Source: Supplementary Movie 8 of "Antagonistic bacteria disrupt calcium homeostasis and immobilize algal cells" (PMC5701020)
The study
The authors grow the flagellated green alga Chlamydomonas reinhardtii with bacteria, including Pseudomonas protegens, and test how the bacteria and the compounds they secrete act on the alga. One such compound is orfamide A, a cyclic lipopeptide. They also test orfamide A on other flagellate algae.

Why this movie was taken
It is the recording made before treatment for one of those other species, the freshwater/wet-soil green alga Haematococcus pluvialis (strain CCAP 34/8, Chlorophyceae); a separate movie was taken after orfamide A was added (35 µM final). Here no orfamide A is present. An 18 µl drop of culture (about 3 million cells per ml) sits on a diagnostic glass slide and is filmed by bright-field microscopy. Single panel, greyscale, no fluorescent marker or stain. Scale bar 100 µm. No clock is printed, and the frame interval and real duration are not stated.

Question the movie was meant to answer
How do H. pluvialis cells behave in the drop before the compound is added, as a baseline for comparison with the treated cells?

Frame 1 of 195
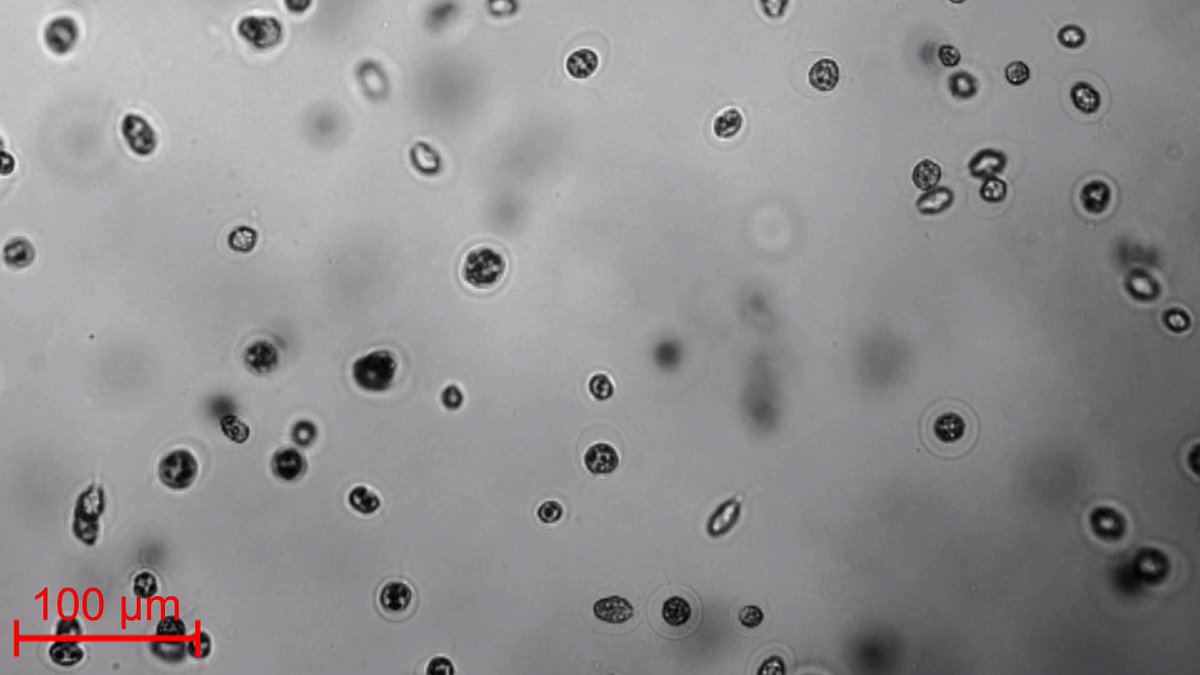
Haematococcus pluvialis is a single-celled green alga whose motile zoospores swim with two anterior flagella, normally powered by dynein-driven bending. Photosynthesis in the chloroplast supplies energy, and an eyespot helps steer cells toward useful light. In this species a wide, transparent gelatinous matrix separates the cell body from its outer boundary; under stress, cells typically lose their flagella, round up and encyst. The experiment will ask whether orfamide A, an amphiphilic bacterial lipopeptide, alters the cells' behaviour, so this untreated drop must show how many swim and how many are already still.

The culture holds a mixture of forms. Many cells are round, about 12–25 µm across, with dense, granular contents, probably chloroplast, pyrenoids and reserves. Several sit inside a thin, clear ring up to about 30 µm wide, which fits the expanded matrix of a zoospore, although a palmella-type wall is possible. Others are oval or spindle-shaped with a pointed end, as expected of swimming zoospores; faint threads at the tip of one elongated cell or pair may be flagella. Blurred cells lie at other depths, so the population occupies the drop's thickness. The cells look intact, but one frame cannot show which are swimming.

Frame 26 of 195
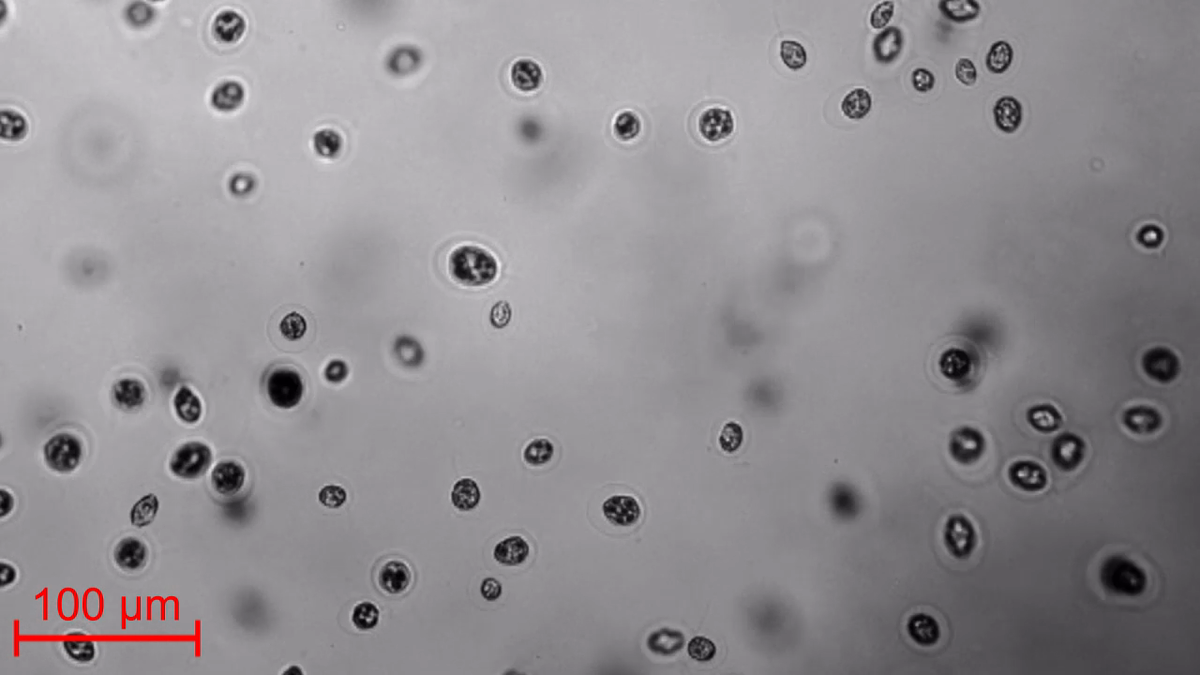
The cells are swimming, each under its own power, on top of a real current. Suspended specks, which cannot propel themselves, all slip about 26–36 µm the same way over this interval, so the current shifts the cells too. It cannot explain the pattern, though: neighbours move in different directions and by different amounts, and about a quarter of the cells that could be followed go against the specks. The two anterior flagella are probably pulling each cell forward while its body turns, but the beat is not resolved here. Cells that lie against each other come apart again, so most contacts look like passing encounters or overlap at different depths rather than lasting adhesion.

Motility varies between cells. A large granular cell wanders and ends close to where it began. The very dark body of the first frame proves to be two overlapping cells that part within a few frames; the darker one travels a few body widths, as do several neighbours, then slows. Some cells with a wide clear ring also move steadily, which favours the expanded matrix of zoospores over the palmella-type wall considered earlier. Round shape therefore does not mean immotile. Bodies remain intact, with no visible bursting or encystment.

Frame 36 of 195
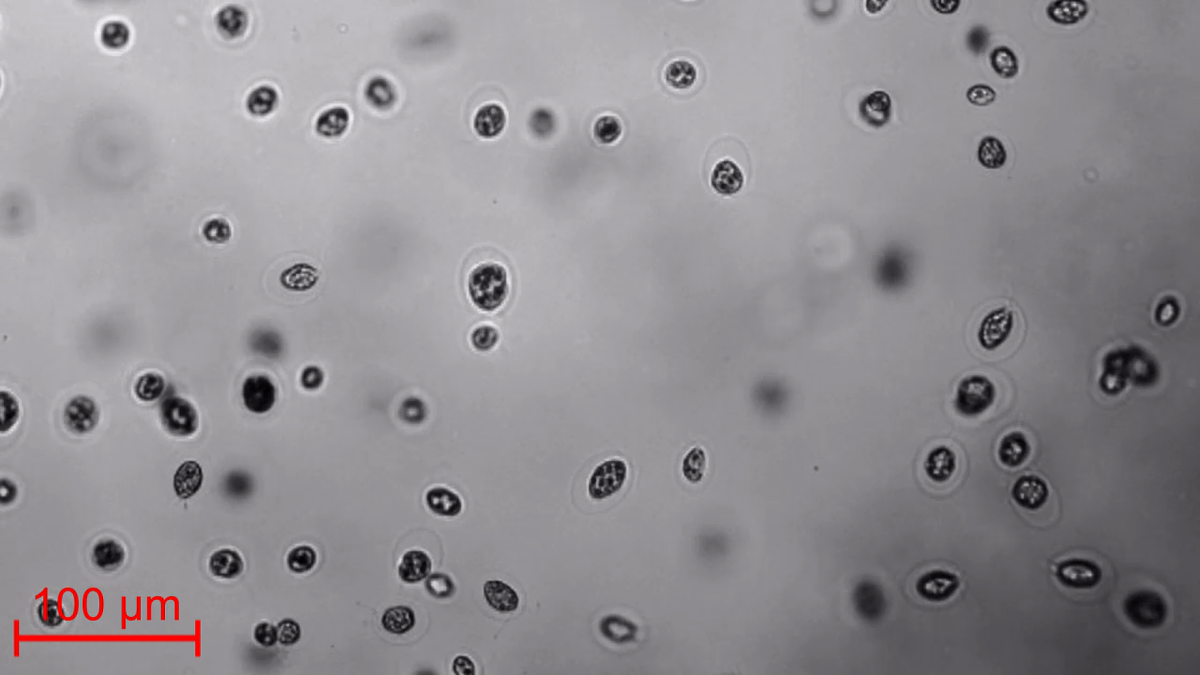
The zoospores keep swimming, and their bodies turn as they travel. Several cells that looked round lengthen into ovals or spindles within a few frames, including one near the very dark cell and another in the right-hand group. Such quick changes fit rigid, elongated bodies swinging from an end-on to a side view better than growth or encystment. The first note's many "round" cells therefore include swimmers seen end-on. The large granular cell also reorients while moving less than its own length.

One cell slides around a darker neighbour, briefly overlaps it, then leaves. A fine thread projects from its leading tip, probably a flagellum, which supports the idea that anterior flagella pull the cell, although the beat remains unresolved. Its departure again argues against lasting adhesion. In some cells the body lies off-centre within its clear matrix, perhaps because the flagellar pole sits close to the outer boundary or the cell is tilted. Cells remain intact.

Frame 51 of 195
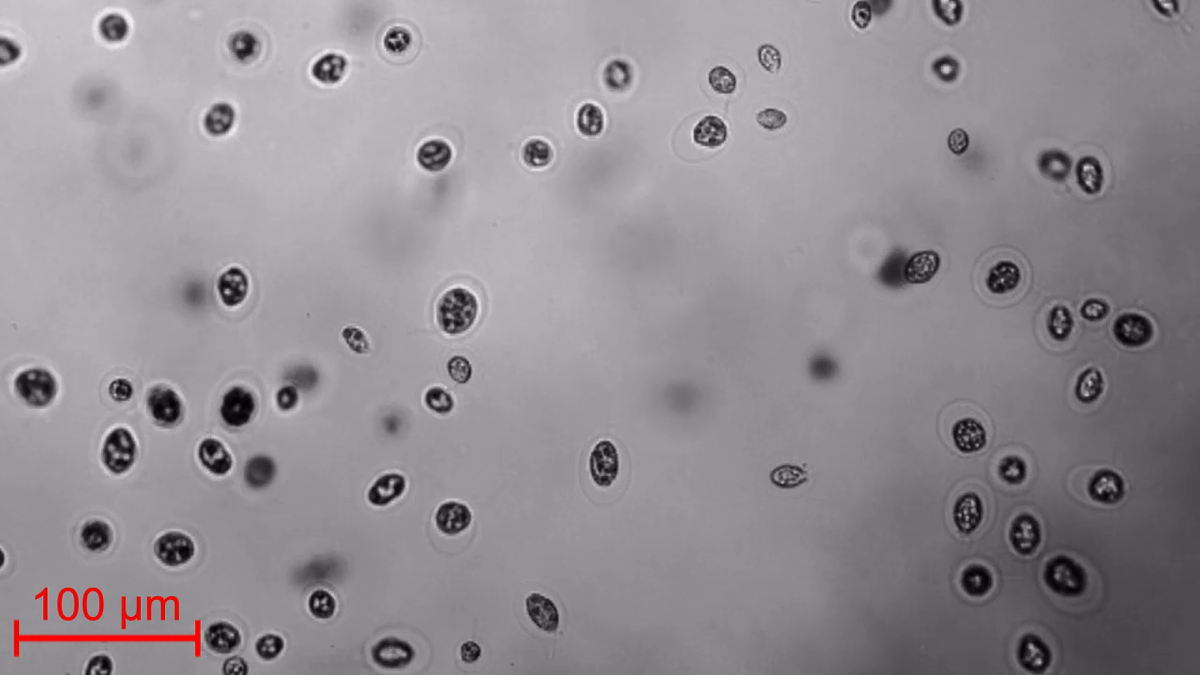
The zoospores keep swimming, and one shows steering followed by propulsion. An isolated, slender cell near the middle first stays almost in place while it swings sideways, then travels about 50 µm in the direction it now faces. Two short projections flank its leading tip, probably the bases of the paired flagella. Another spindle-shaped cell also moves with a thread at its front. This strengthens the case for anterior flagella pulling. An imbalance between the two beats could produce such a turn, but the beat is still unresolved.

The swimmers also cross at different depths: the clump beside the right-hand group resolves into separate cells, and a small cell draws clear of the large granular one, again without lasting adhesion. The very dark cell shifts only about 13 µm, so it may be swimming weakly or simply drifting. It has a clear ring too, so a ring alone does not identify an active swimmer. No cell visibly bursts or encysts.

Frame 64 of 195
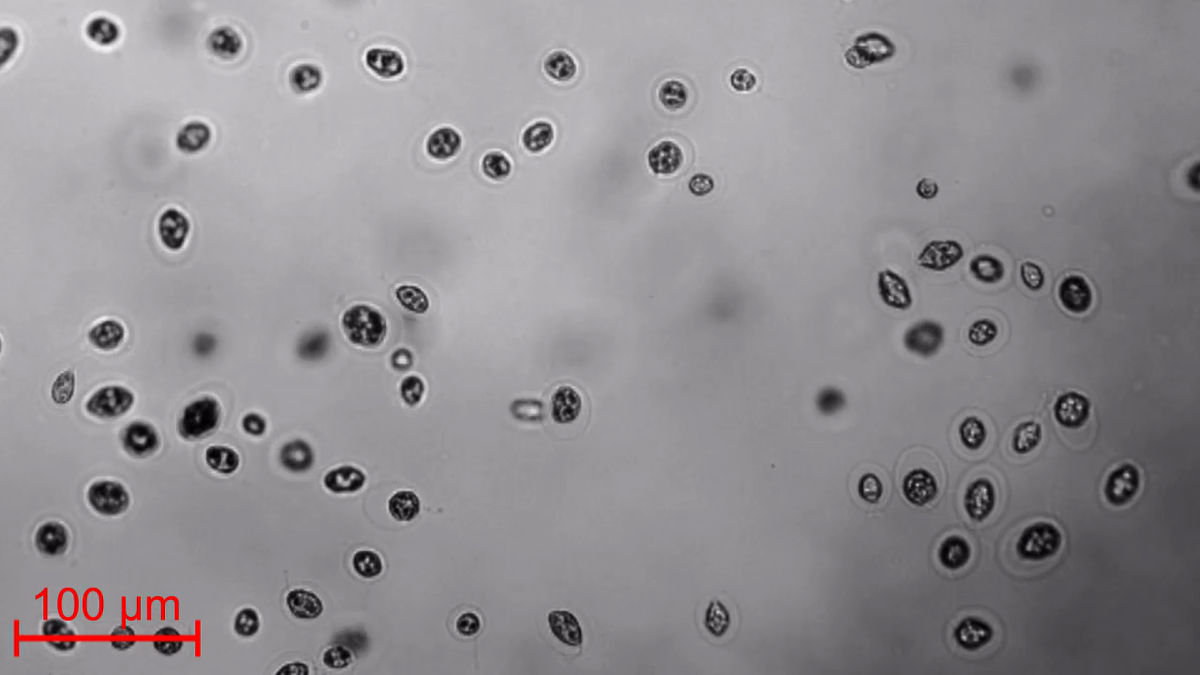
The zoospores are still swimming, and they differ in how they do it: some hold a course while others stop and turn. One slender cell left of centre runs about 100 µm along a nearly straight path, passing the large granular cell and its small neighbours without sticking. A straight run needs the two flagella to pull about equally over time, and rotation of the body probably averages out small imbalances. The cell that steered earlier advances toward the right-hand group, then slows and turns rounder, probably swinging end-on.

The large granular cell now moves about 50 µm, so it does travel rather than only wander. Several neighbours shift the same way, so drift may contribute, but the slender cell goes against them. The very dark cell shifts about 20 µm and looks longer, probably from tilting.

One apparently single dark body separates into two cells within a few frames, which fits overlap at different depths, since division would be far slower. No cell visibly bursts or encysts.

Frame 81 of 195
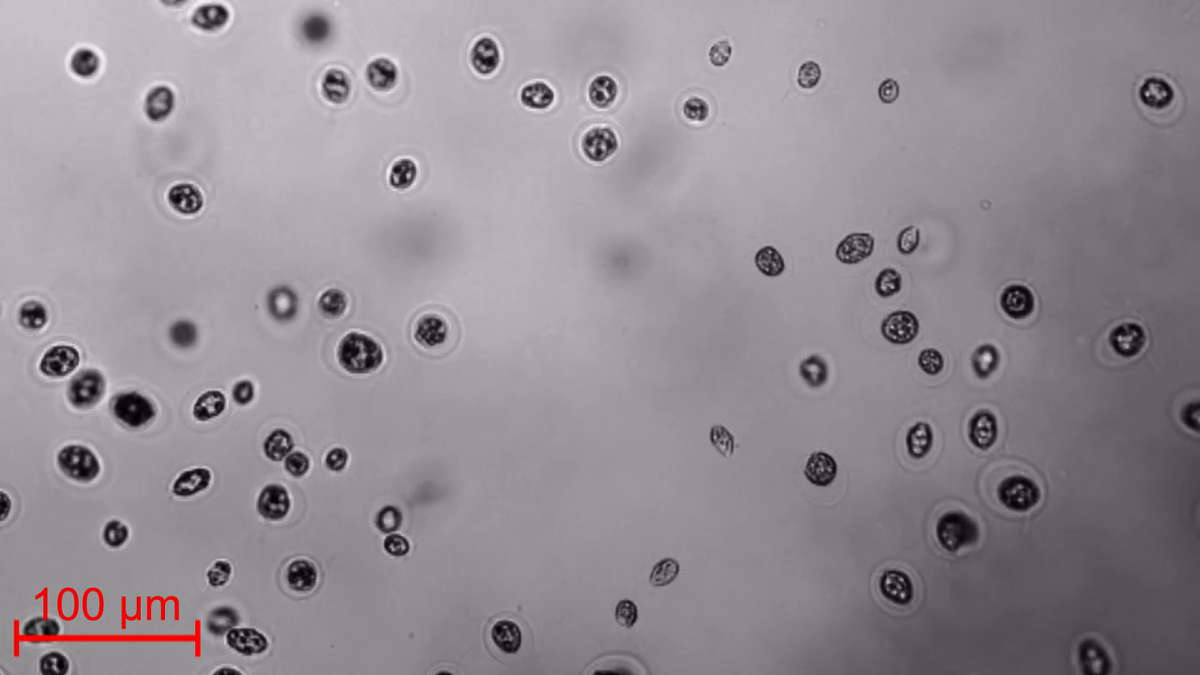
The zoospores are swimming in three dimensions, and a crossing near the middle of the drop shows they power themselves. A cell with a wide clear ring travels about 85 µm and ends beside the large granular cell. The slender cell that earlier ran past the granular cell, now out of focus, crosses it and carries on about 100 µm the opposite way, sharpening into a spindle. It does so against the current, because suspended specks slip about 20 µm the other way. Drift can therefore account for only part of the ringed cell's run and none of the slender cell's. The matrix moves with its cell and does not prevent swimming.

One spindle curves around the large granular cell, probably because its two flagella pull unequally for a while. The very dark cell shifts about 35 µm alongside several neighbours. If the current there matches the specks farther off, drift explains roughly half of that, so propulsion is possible but not shown. A smaller cell touches or overlaps it for some frames, pivots, then separates, so even this longer contact is not adhesion. No cell visibly bursts or encysts.

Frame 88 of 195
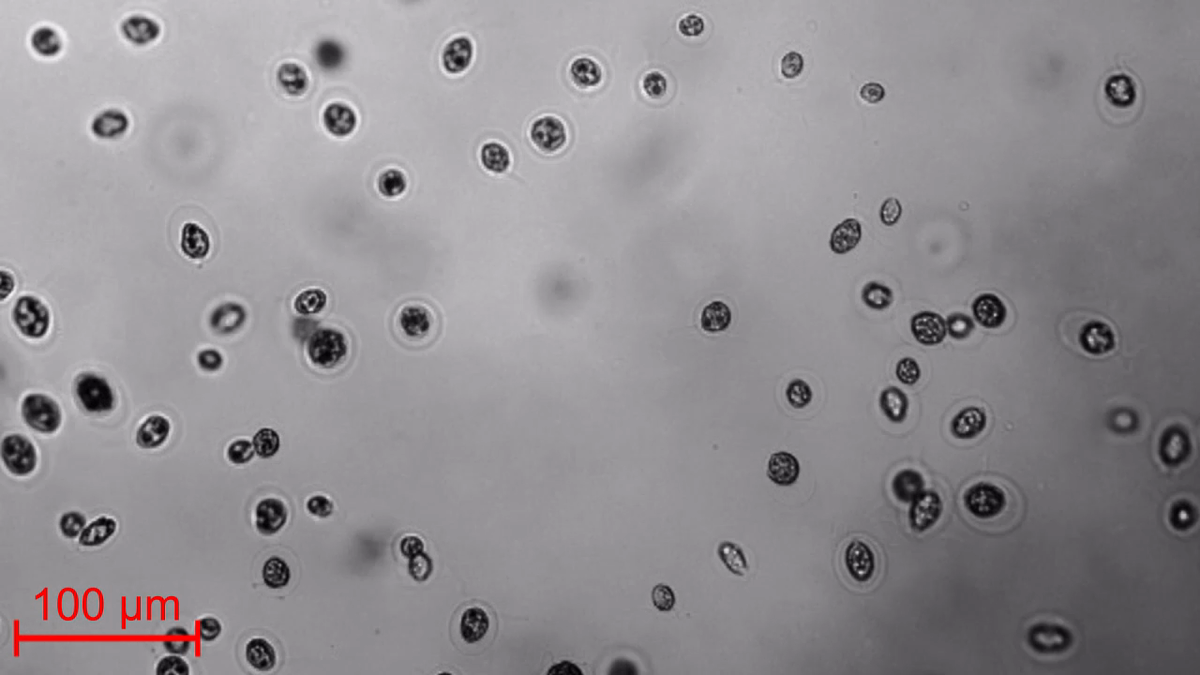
The zoospores keep swimming through the drop's depth, and a slow drift is now clearer: the large granular cell, the very dark cell and several ringed cells on the far side all shift about 15–25 µm the same way. The very dark cell therefore still gives no clear sign of propulsion. A slender cell near the middle swims on its own course, swinging to a new heading and travelling about 65 µm with its pointed end leading, as expected if anterior flagella pull it.

A small cell below the very dark cell's neighbours slips behind or in front of a rounder one, is hidden for several frames, then emerges on the opposite side. Only cells at different depths could cross this way, so their apparent contact was overlap. One pair farther toward the middle instead pivots and moves together throughout, so brief attachment remains possible there. No cell visibly bursts or encysts.

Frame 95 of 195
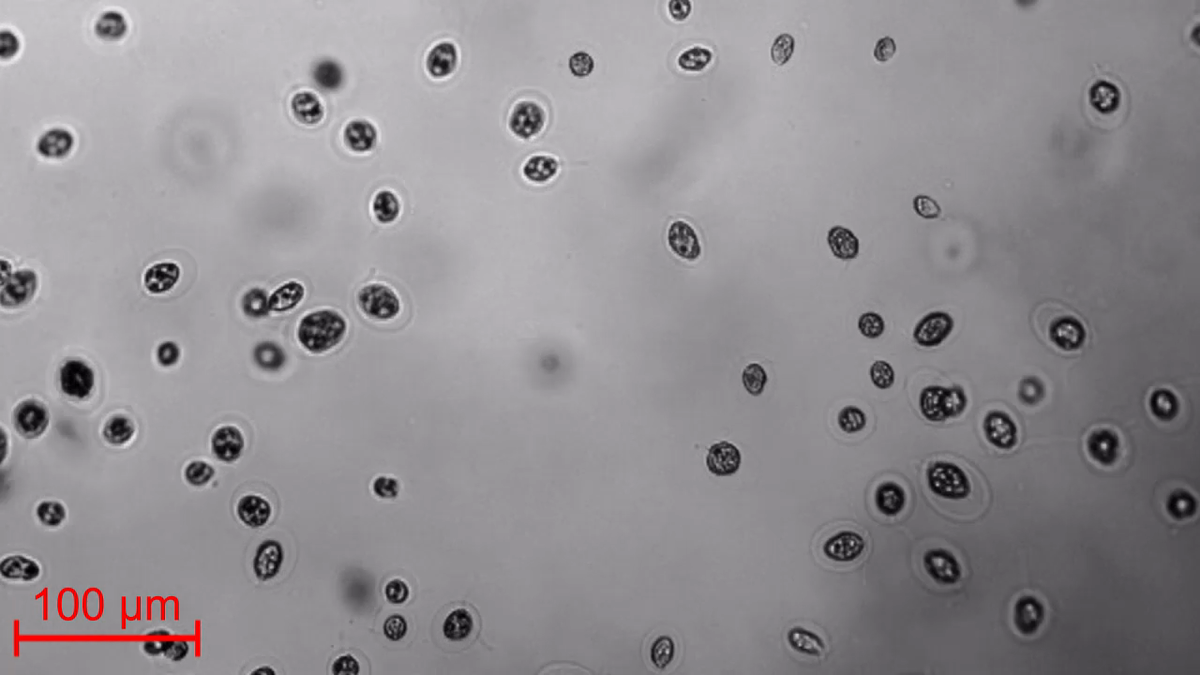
The zoospores keep swimming, and one shows its propulsion clearly. Among the upper cells near the middle, a rounded cell with a thread at its leading edge moves about 30 µm, curves onto a new heading and lengthens as it tilts into view. The thread, probably a flagellum, points along the new course, which runs against the modest drift of neighbours, as expected if anterior flagella pull. The very dark cell shifts only about 12 µm with that drift, so it still shows no clear propulsion.

The pair suspected of brief attachment now separates by about 20 µm, and several others also part, arguing further against lasting adhesion. Two cells in the right-hand group do travel about 40 µm together, partly overlapping, so temporary contact there remains possible. One ringed cell turns, and its off-centre matrix turns with it, suggesting that the lopsidedness is built into that cell rather than produced by tilt. No cell visibly bursts or encysts.

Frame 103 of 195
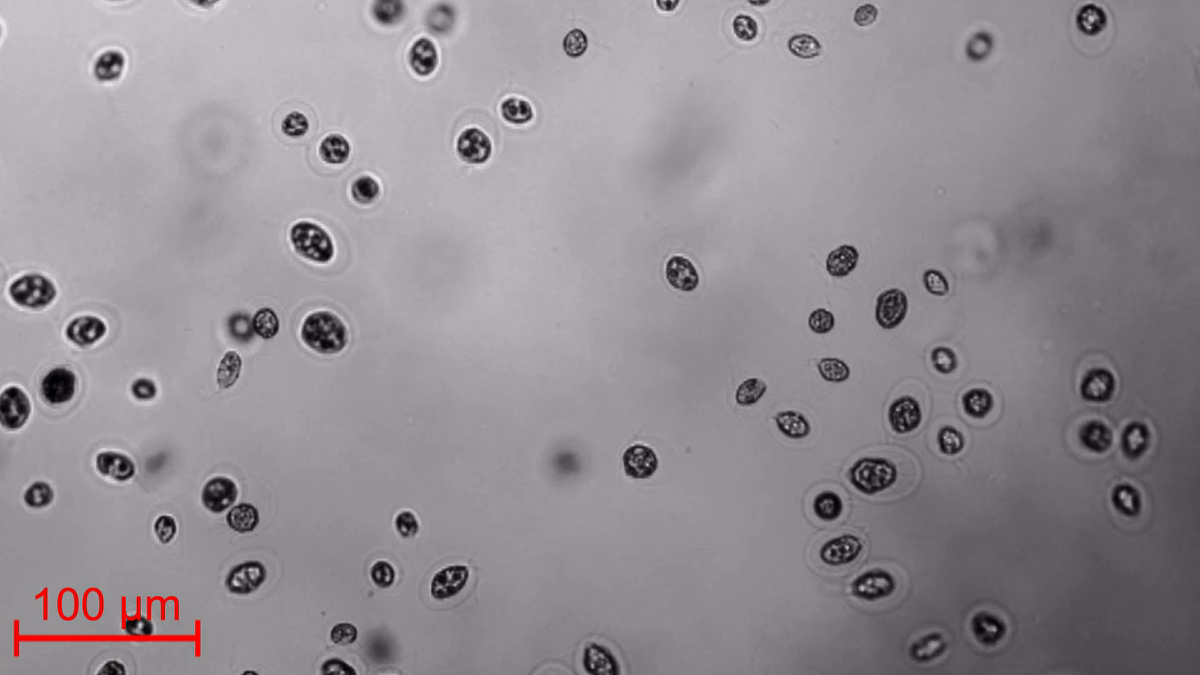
The zoospores keep swimming on individual courses, and a slender cell passes two others without sticking. Starting beside the large granular cell, it crosses one rounded neighbour and then a second, blurred one, and leaves about 50 µm away with its narrow end leading. The blurred cell lies at a different depth, so that crossing is overlap. The first neighbour sharpens as it separates, so it changes depth too. A ringed cell near the granular one travels about 50 µm the other way, with a fine projection at its leading tip, probably a flagellum pulling it.

In the right-hand group, several ringed cells move about 35–40 µm the same way, yet one among them stays almost in place. Uniform drift cannot explain this; it may be swimming against a flow while the others drift or swim with it. The overlapping pair there separates to about 28 µm, so any contact was brief. The very dark cell shifts only about 10 µm, still without clear propulsion. No cell visibly bursts or encysts.

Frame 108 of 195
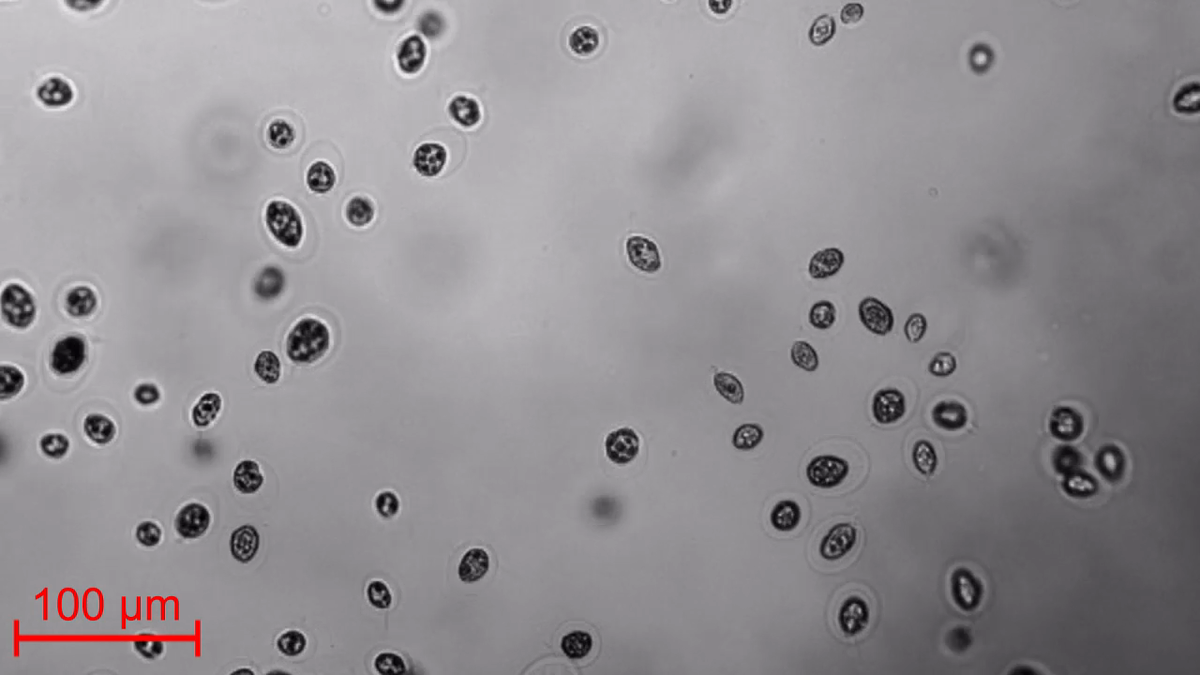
The zoospores keep swimming, and three neighbours beside the large granular cell show different modes. The blurred cell and the small one it overlapped part in opposite directions, by about 25 µm each. The small cell first turns its pointed end toward the granular cell, almost touching it, then swings round and leaves. A brief imbalance between its flagella could cause this turn, with or without contact. The slender cell advances about 25 µm behind a fine thread at its narrow front, again fitting flagella that pull.

A touching pair nearer the scale bar also separates to nearly 40 µm, so that contact did not last. At the far right, one cell closes on another and overlaps it, with attachment still undecided.

Many ringed cells in the right-hand group shift together by about 25 µm, while two blurred cells elsewhere move the opposite way, so flow may differ with depth or place. The very dark cell shifts about 18 µm alongside two neighbours and briefly lengthens, probably by tilting; propulsion remains unproven. No cell visibly bursts or encysts.

